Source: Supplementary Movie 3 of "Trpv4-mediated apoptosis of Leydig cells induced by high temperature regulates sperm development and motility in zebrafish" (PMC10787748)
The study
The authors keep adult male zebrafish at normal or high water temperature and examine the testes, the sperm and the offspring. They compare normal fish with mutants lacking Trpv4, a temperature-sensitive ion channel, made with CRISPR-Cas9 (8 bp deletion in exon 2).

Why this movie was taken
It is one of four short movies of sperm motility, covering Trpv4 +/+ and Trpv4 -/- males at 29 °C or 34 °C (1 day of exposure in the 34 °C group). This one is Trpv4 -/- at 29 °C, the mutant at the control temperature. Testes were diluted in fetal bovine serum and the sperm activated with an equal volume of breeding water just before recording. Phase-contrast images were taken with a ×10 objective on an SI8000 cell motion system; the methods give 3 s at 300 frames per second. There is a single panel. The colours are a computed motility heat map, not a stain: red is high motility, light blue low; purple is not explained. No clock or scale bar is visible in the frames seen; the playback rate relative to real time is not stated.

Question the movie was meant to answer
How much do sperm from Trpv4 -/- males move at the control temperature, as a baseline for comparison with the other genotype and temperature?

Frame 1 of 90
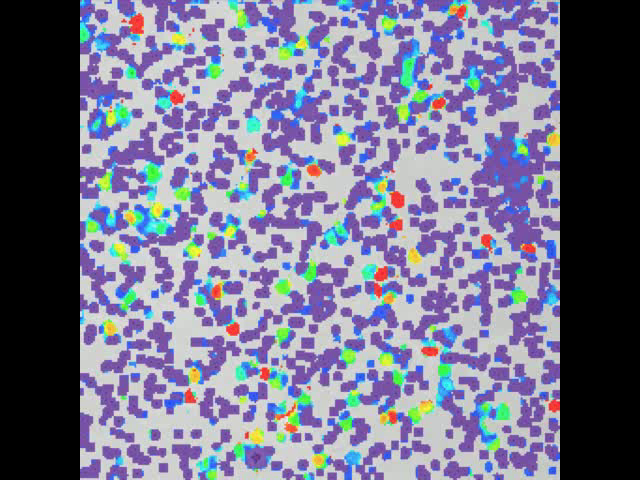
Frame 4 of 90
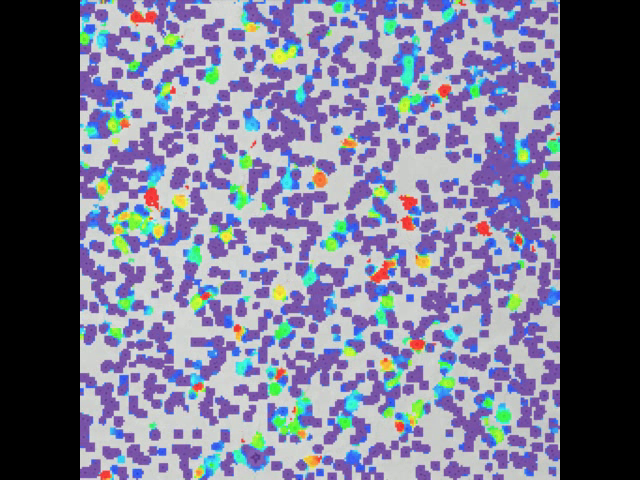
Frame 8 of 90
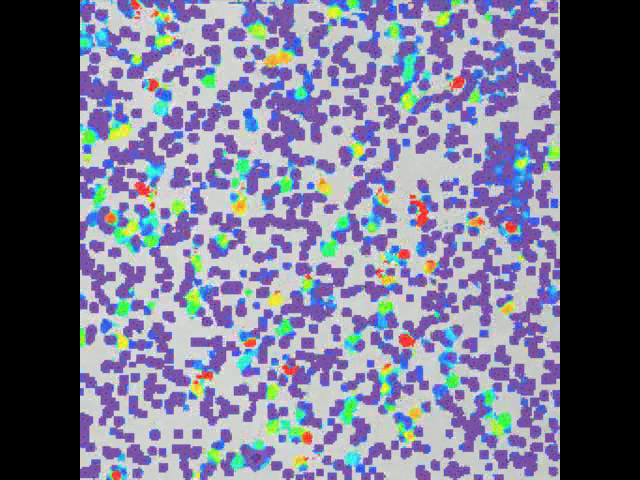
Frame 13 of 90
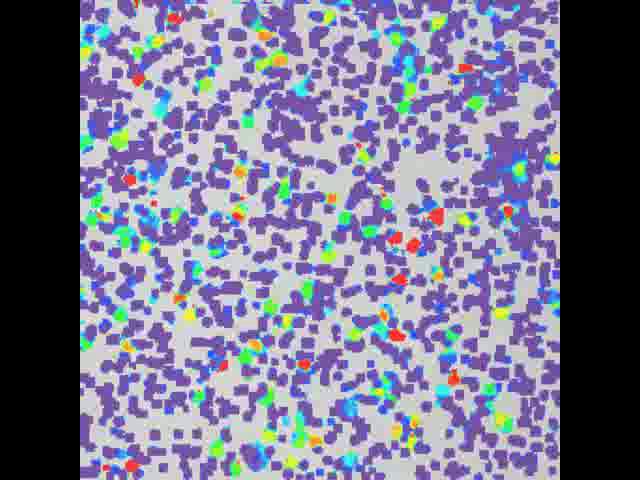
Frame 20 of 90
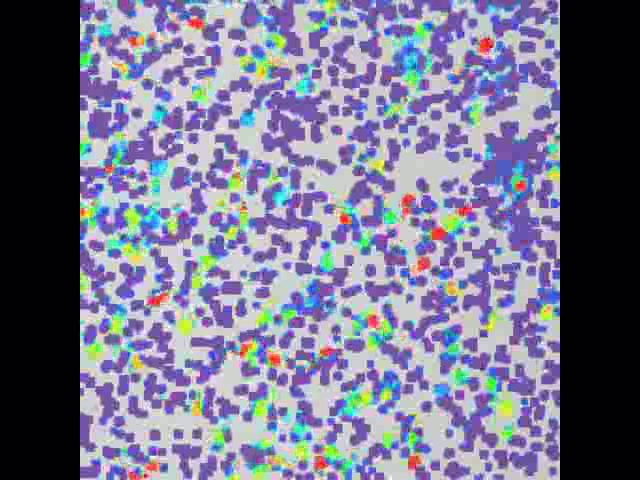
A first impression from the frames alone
Trpv4-/- sperm at 29 °C include an unusually large class of slow, intermediate-scoring swimmers. Intermediate scores cover about 11-13% of the marked area, against 1-2% for high scores, and mostly belong to cells that travel slowly; high scorers go about 1.7 times as fast. The earlier comparison found similar fast swimmers in the wild-type movie but far fewer intermediate ones. Inference: losing Trpv4 may spare full-speed swimming yet change how many sperm activate partly, how strongly they beat, or how long they stay active. A Ca2+-permeable channel that responds to warmth, and to swelling in other cells, could plausibly shift an activation threshold in sperm or alter maturation in the testis. One sample per genotype, a possibly different score scale and different time after activation could also produce this.

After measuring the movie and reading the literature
A current probably makes mutant sperm look slow
The many slow-looking sperm in this one mutant movie are really there, but most move along a single axis as if swimming against, or being carried by, an unnoticed current, so they are no good evidence about the missing gene.

Not testable here: replicate males, tracer beads, reversed flow and raw images. The cause below is therefore inferred, from one movie.

The observation holds. In the mutant 29 °C movie 256 of 311 tracks score in the middle range, against 17 of 81 in wild type at 29 °C and 62 of 159 in mutant at 34 °C. Wild type at 34 °C has 70 of 72, but those cells circle with no common axis. Equal score means similar ground speed in all movies, apart from one bin of five wild-type 34 °C tracks.

The genotype reading is not supported. The other mutant movie lacks the class, and the cells behave as partial activation would not predict. Slow cells across the field share one axis (axial order 0.57, n=176). Of the 256, 54 form a narrow up-right beam, like loose cells carried by fluid; 147 go down-left; 55 do neither.

A held-out test supports a current. Its speed was taken only from the beam, 2.53 px per image, and subtracted from the 202 other middle-score tracks. Those above 3.5 px rose from 55 to 165 of 202, and the median went from 2.88 to 5.11, near the ground-speed medians of wild type at 29 °C (5.8) and mutant at 34 °C (5.2). Of 24 directions, the one that best evens out speeds is a single 15-degree step from the beam. The same subtraction evened out speeds in 0 of 3 other movies. Red cells also go 7.0 px one way and under 5 the other.

Results against this: a mirror band of 56 tracks is as narrow as the beam, so part of the motion may be two opposing layers; this would still be fluid motion. With a weaker current (1.3 px), 75 of 202 tracks stay below 3.5, so a truly slow minority is possible. A cosine fit gives a smaller effect (0.88).

The paper displays the green cells and near-parallel tracks (Fig. 4a, b) without comment in the passages read, and its per-fish means do not set mutants at 29 °C clearly below wild type (Fig. 4c). Supplementary wild-type samples also contain middle-score cells.

The nearest paper opened is PMC4031982: mammalian sperm head upstream in shear. Here 168 of 218 non-beam tracks head against the inferred flow, but only 18 of 55 full-score cells do, and wild type at 29 °C shows heading bias (46 of 67) without the flow signature. Zebrafish rheotaxis is only a lead.

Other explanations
Trpv4 loss causes partly activated sperm: about 10%. For: seen in a mutant; 37 of 202 non-beam intermediates stay below 3.5 even after correction (75 of 202 with the weaker current). Against: absent in KO 34; does not predict a common axis or a speed that depends on heading. Needs replicate males; cannot be run.

Later time after activation: about 8%, could add. For: time is given only as 'immediately prior'. Against: single axis, full-speed cells present, no slowing in the clip.

Two opposing fluid layers carrying passive cells both ways: about 10%. For: 56 tracks in the mirror band against 54 in the beam; also an artefact of fluid motion. Against: the down-left group as a whole is a wide arc, perpendicular SD 1.70.

Score scaling or compression: about 2%. Against: same score, similar speed; tracker-free correlation shows the same two directions in KO 29.

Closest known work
PMC4031982 (opened, passages): nearest. Human and bull sperm in shear flow swim upstream near surfaces and are advected downstream when flow is strong. Same: heading against flow lowers ground speed. Differs: controlled microfluidics, mammals; here an inferred current, zebrafish.
PMC10787748 (source, opened): shows the maps and parallel tracks without comment in passages read.
PMC4804285 (opened, passages): human sperm rheotaxis as a passive process.
PMC11335209 (opened, passages): Trpv4 antagonist RN-1734 in seabream sperm spared motility and VCL at 5-30 s, impaired motility at 60 s; seawater, drug. Nearest to the first reader's idea.
PMC9338266, PMC6051745 (abstracts only): chicken sperm rheotaxis; TRPV4 in human sperm.
Left as new: only a possible, uncontrolled hint of upstream heading in a teleost; two searches found no such paper.

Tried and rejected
Per-movie colour scaling. Camera drift (0 px). Slowing during the clip (none). Coherent pulsing (no clear oscillation). Regional confinement (both directions occur across the field). Upstream pattern repeating in KO 34, claimed earlier: weakened, no passive beam there. Beat frequency not testable at about 45 distinct images with overlay.

